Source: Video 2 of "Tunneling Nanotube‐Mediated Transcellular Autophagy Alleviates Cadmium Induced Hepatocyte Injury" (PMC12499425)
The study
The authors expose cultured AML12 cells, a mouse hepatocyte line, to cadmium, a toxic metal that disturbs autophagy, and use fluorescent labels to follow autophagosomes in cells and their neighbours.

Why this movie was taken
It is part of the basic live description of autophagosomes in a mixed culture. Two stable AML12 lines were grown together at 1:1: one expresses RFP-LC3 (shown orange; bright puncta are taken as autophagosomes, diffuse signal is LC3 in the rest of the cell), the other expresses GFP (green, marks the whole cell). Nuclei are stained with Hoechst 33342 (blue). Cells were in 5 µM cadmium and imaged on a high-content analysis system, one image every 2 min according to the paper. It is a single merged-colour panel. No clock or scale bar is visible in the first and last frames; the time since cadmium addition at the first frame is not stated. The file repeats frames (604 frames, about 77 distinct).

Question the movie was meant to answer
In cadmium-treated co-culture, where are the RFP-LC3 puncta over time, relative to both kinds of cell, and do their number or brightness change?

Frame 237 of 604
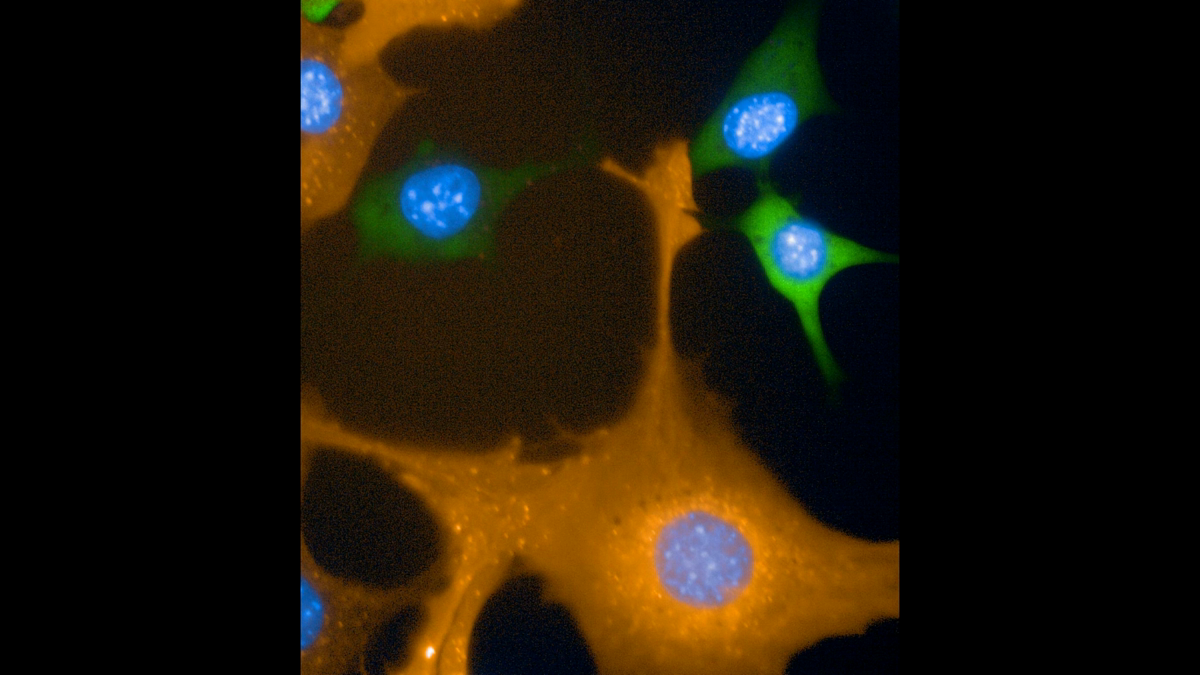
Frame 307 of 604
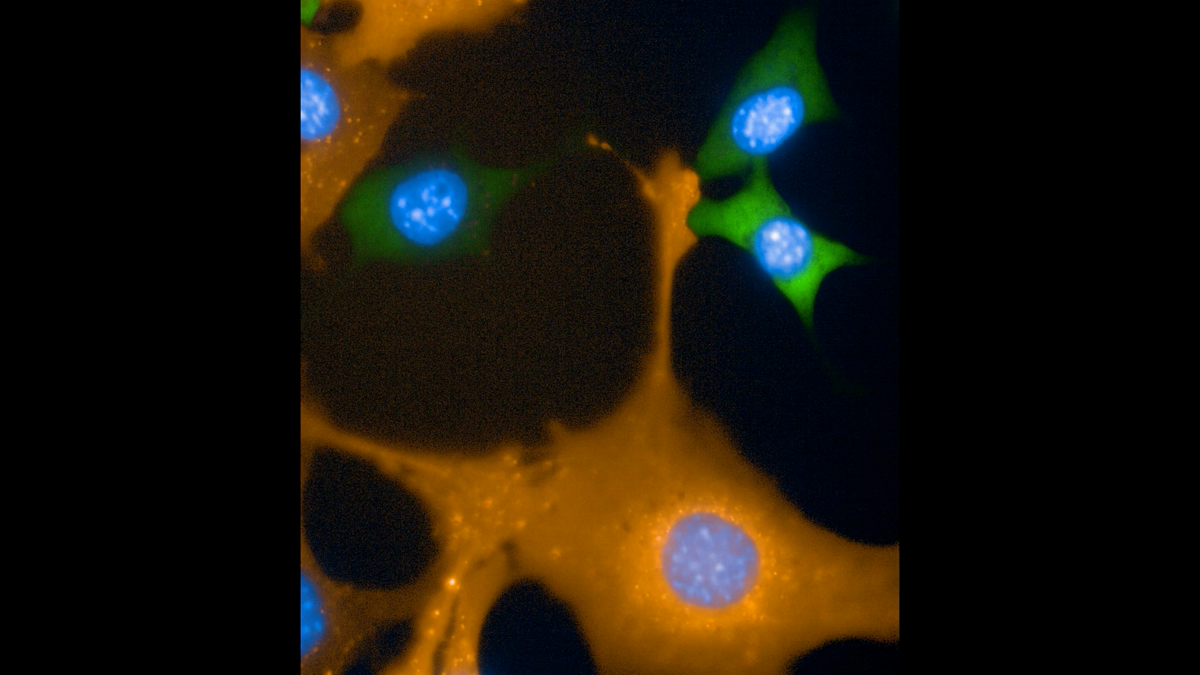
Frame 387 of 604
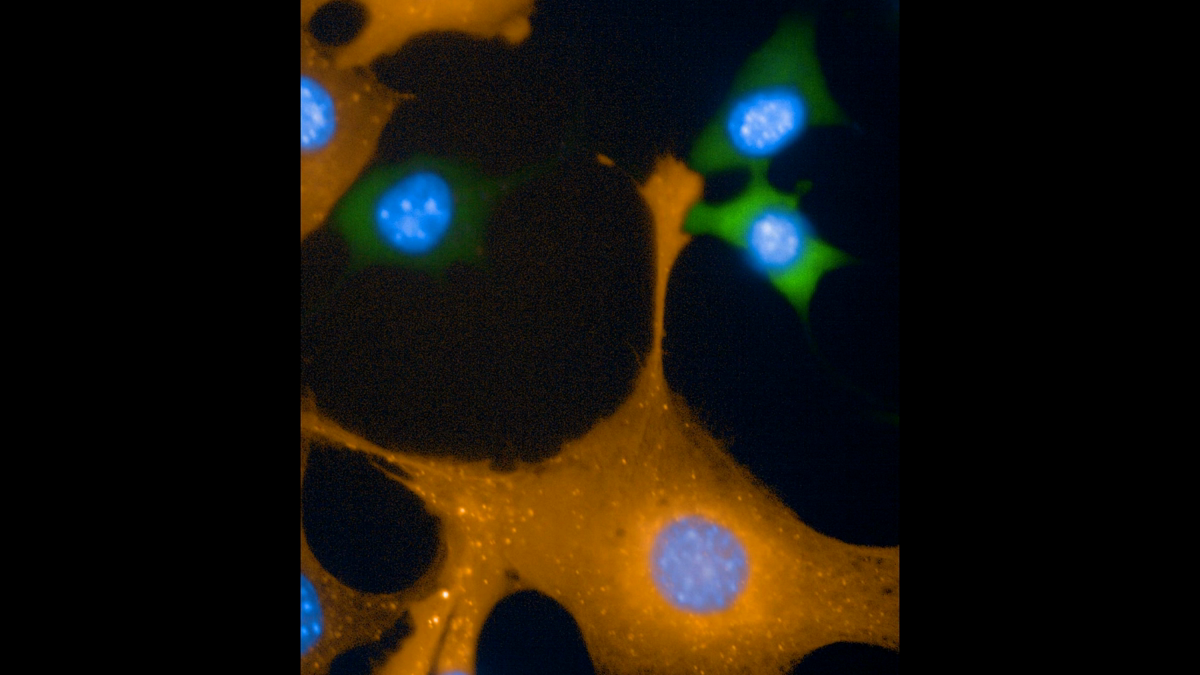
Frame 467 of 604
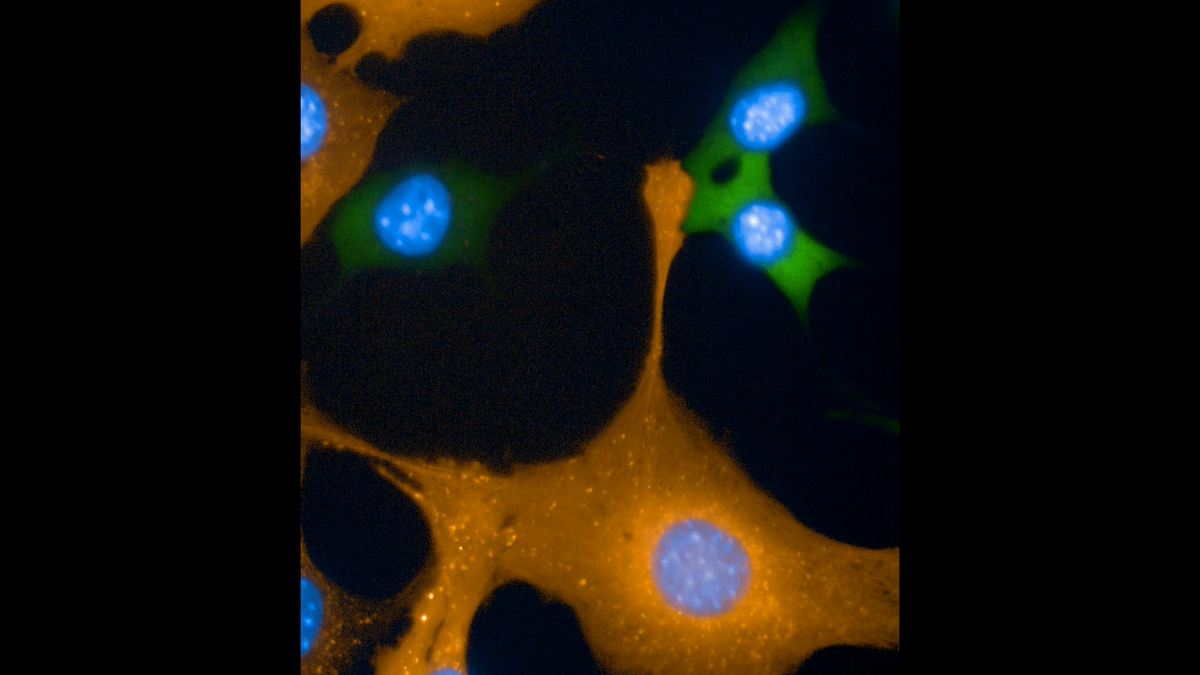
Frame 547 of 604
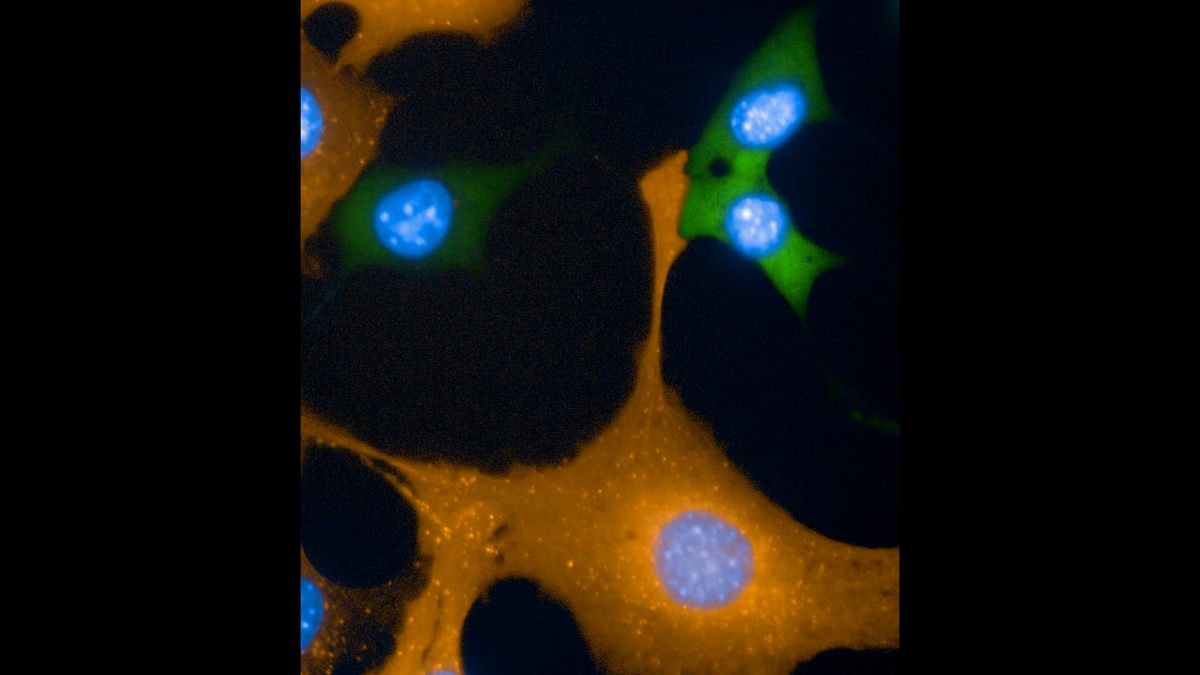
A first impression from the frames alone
An RFP-LC3 branch beads, parts under tension and leaves a fragment behind. Seen in frames: the branch becomes a beaded strand (307-358). The inner bead merges with the process (by 387) while the outer bead stays out and lengthens (409-443). By 460 the inner part is a stub and a faint speck remains on the substrate. Inference: the tip was still adherent, so the strand failed under tension. Established knowledge: membrane left on retraction fibres, including migrasomes, can be taken up by other cells. If LC3 is enriched in the beads, this could pass material on without lasting contact.

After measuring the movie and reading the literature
A retracting cell branch beads and leaves crumbs
In one cadmium-treated liver cell, a thin side arm breaks up into beads that run back into the cell, its thread fades from view, and a faint speck stays behind for about half an hour next to a neighbouring cell's tip.

What cannot be tested comes first. There is no membrane dye, free-RFP control, faster imaging or untreated movie, so tension, scission, LC3 enrichment and cadmium dependence stay open, and uptake was not seen.

What is seen, in one branch of one cell: a side branch of the RFP-LC3 process reaches the tip of the isolated GFP cell's arm. At images 31-38 it is a thread with two beads. The inner bead runs back into the process by image 39. The outer bead does not stay out: it leaves the GFP tip, moves inward and is almost home by image 44. One image later the thread has nearly vanished, a short stub is seen on the process, and a faint speck remains. The speck and its tail hold about 10-14% of the last strand's signal and the speck lasts to the end, about 30 min, clearly above noise in every image.

Several measurements limit the reading. The speck is 3-7 px from the GFP arm, so bare substrate is not shown as the anchor. A faint thread is seen again at images 55-58. In the same movie a GFP cell's tail shows a distal blob beyond an apparently empty stretch, then is continuous again. A lost thread is therefore not proof of a break, and I put a persisting thread at 35%. The same tail shows that a cell without RFP-LC3 makes such blobs, so LC3 need not drive the beads, which are also dimmer than the diffuse process.

Among five RFP-LC3 retractions in two movies, two leave a measured remnant: this branch and the left arm in Supplemental Video 1, where no cell is visible at the tip. Three do not: the Video 1 fork, the Video 1 lobe (a faint arc by eye that failed the test) and a thin spike against high background. Remnants recur but are not the rule.

The best account is ordinary retraction and shedding of a held protrusion (65%). Both beads travel back to the donor, which argues against their being delivered autophagosomes.

The paper prints the beaded branch in Figure 1C without comment and stops before the thread is lost. Cleavage of held filopodial tips with a vesicle left behind is published, as are beading under tension, broken retraction fibres and LC3 in retraction fibres. What remains is a caution, by inference: remnants left at contacts are not obviously covered by the 0.4 µm Transwell test.

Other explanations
1) A thread below detection persists, so there is no complete break (35%, raised from 25%). For: faint line at images 55-58; the GFP tail whose apparent gap filled again. Against: abrupt loss and recoil stub at image 45; the remnant stops following the process. A new protrusion touching the speck would also explain the line.
2) The beads are autophagosomes being delivered to the GFP cell (5-10%). For: the outer bead abuts the GFP arm at images 30-36. Against: 2 of 2 beads travel back to the RFP cell, are broader than compact specks, and a GFP tail makes similar blobs.
3) The remnant is held by the GFP cell tip rather than the substrate (about 50%, compatible with the main account). For: gap 0-7 px. Against as a general rule: the Video 1 left-arm remnant has no cell visible at its tip.
4) Noise, focus, bleaching or compression (<5%). Against: speck contrast at least twice, usually about three times, the largest noise peak in every image 45-60.
5) Cadmium causes it: cannot tell, no untreated movie.

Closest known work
Nearest: PMC7693753 (passages read): 2-min live imaging of trabecular meshwork cells; an anchored filopodial tip is cleaved, leaves a vesicle, and the filopodium retracts. Same: held tip, remnant, retraction. Differs: actin label, cell type, no LC3, no beads described in the passages read.
PMC9950420 (passages read): a tension jump beads membrane tubes, swellings move along the tube and mature into migrasomes. Differs: here the beads drain back.
PMC7617726 (passages read): review; retraction fibres break, bead into retractosomes, and leave migrasomes that may be taken up. Differs: size, no LC3 reporter.
PMC10826056 (passages read): LC3B-positive autophagosomes in glioblastoma retraction fibres and migrasomes, which increase with chloroquine. Differs: no cadmium, other cell; here no LC3-positive vesicle in the remnant is shown.
PMC10604759 (abstract only): mitochondrial transfer between hepatocytes by nanotubes, impaired by cadmium.
Left as new: only the setting (RFP-LC3 AML12 cell in cadmium, beside a GFP cell), 1 branch.

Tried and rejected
Speck detector in the GFP cell returned mostly noise. First noise box included an RFP-cell edge (maximum about 50) and was replaced by an empty area. First green-arm threshold missed the visible tip; redone with 3-image averaging, and only the gap column is used, as approximate. Extra retractions surveyed by eye and partly measured: the Video 1 lobe arc failed the test, so it is not counted. That filter favours compact spots and may miss a broad faint arc. The GFP tail profile is a row maximum and its later fate is not resolved. A cadmium-migrasome-hepatocyte search found no direct match, which is weak evidence. A check was a placeholder.

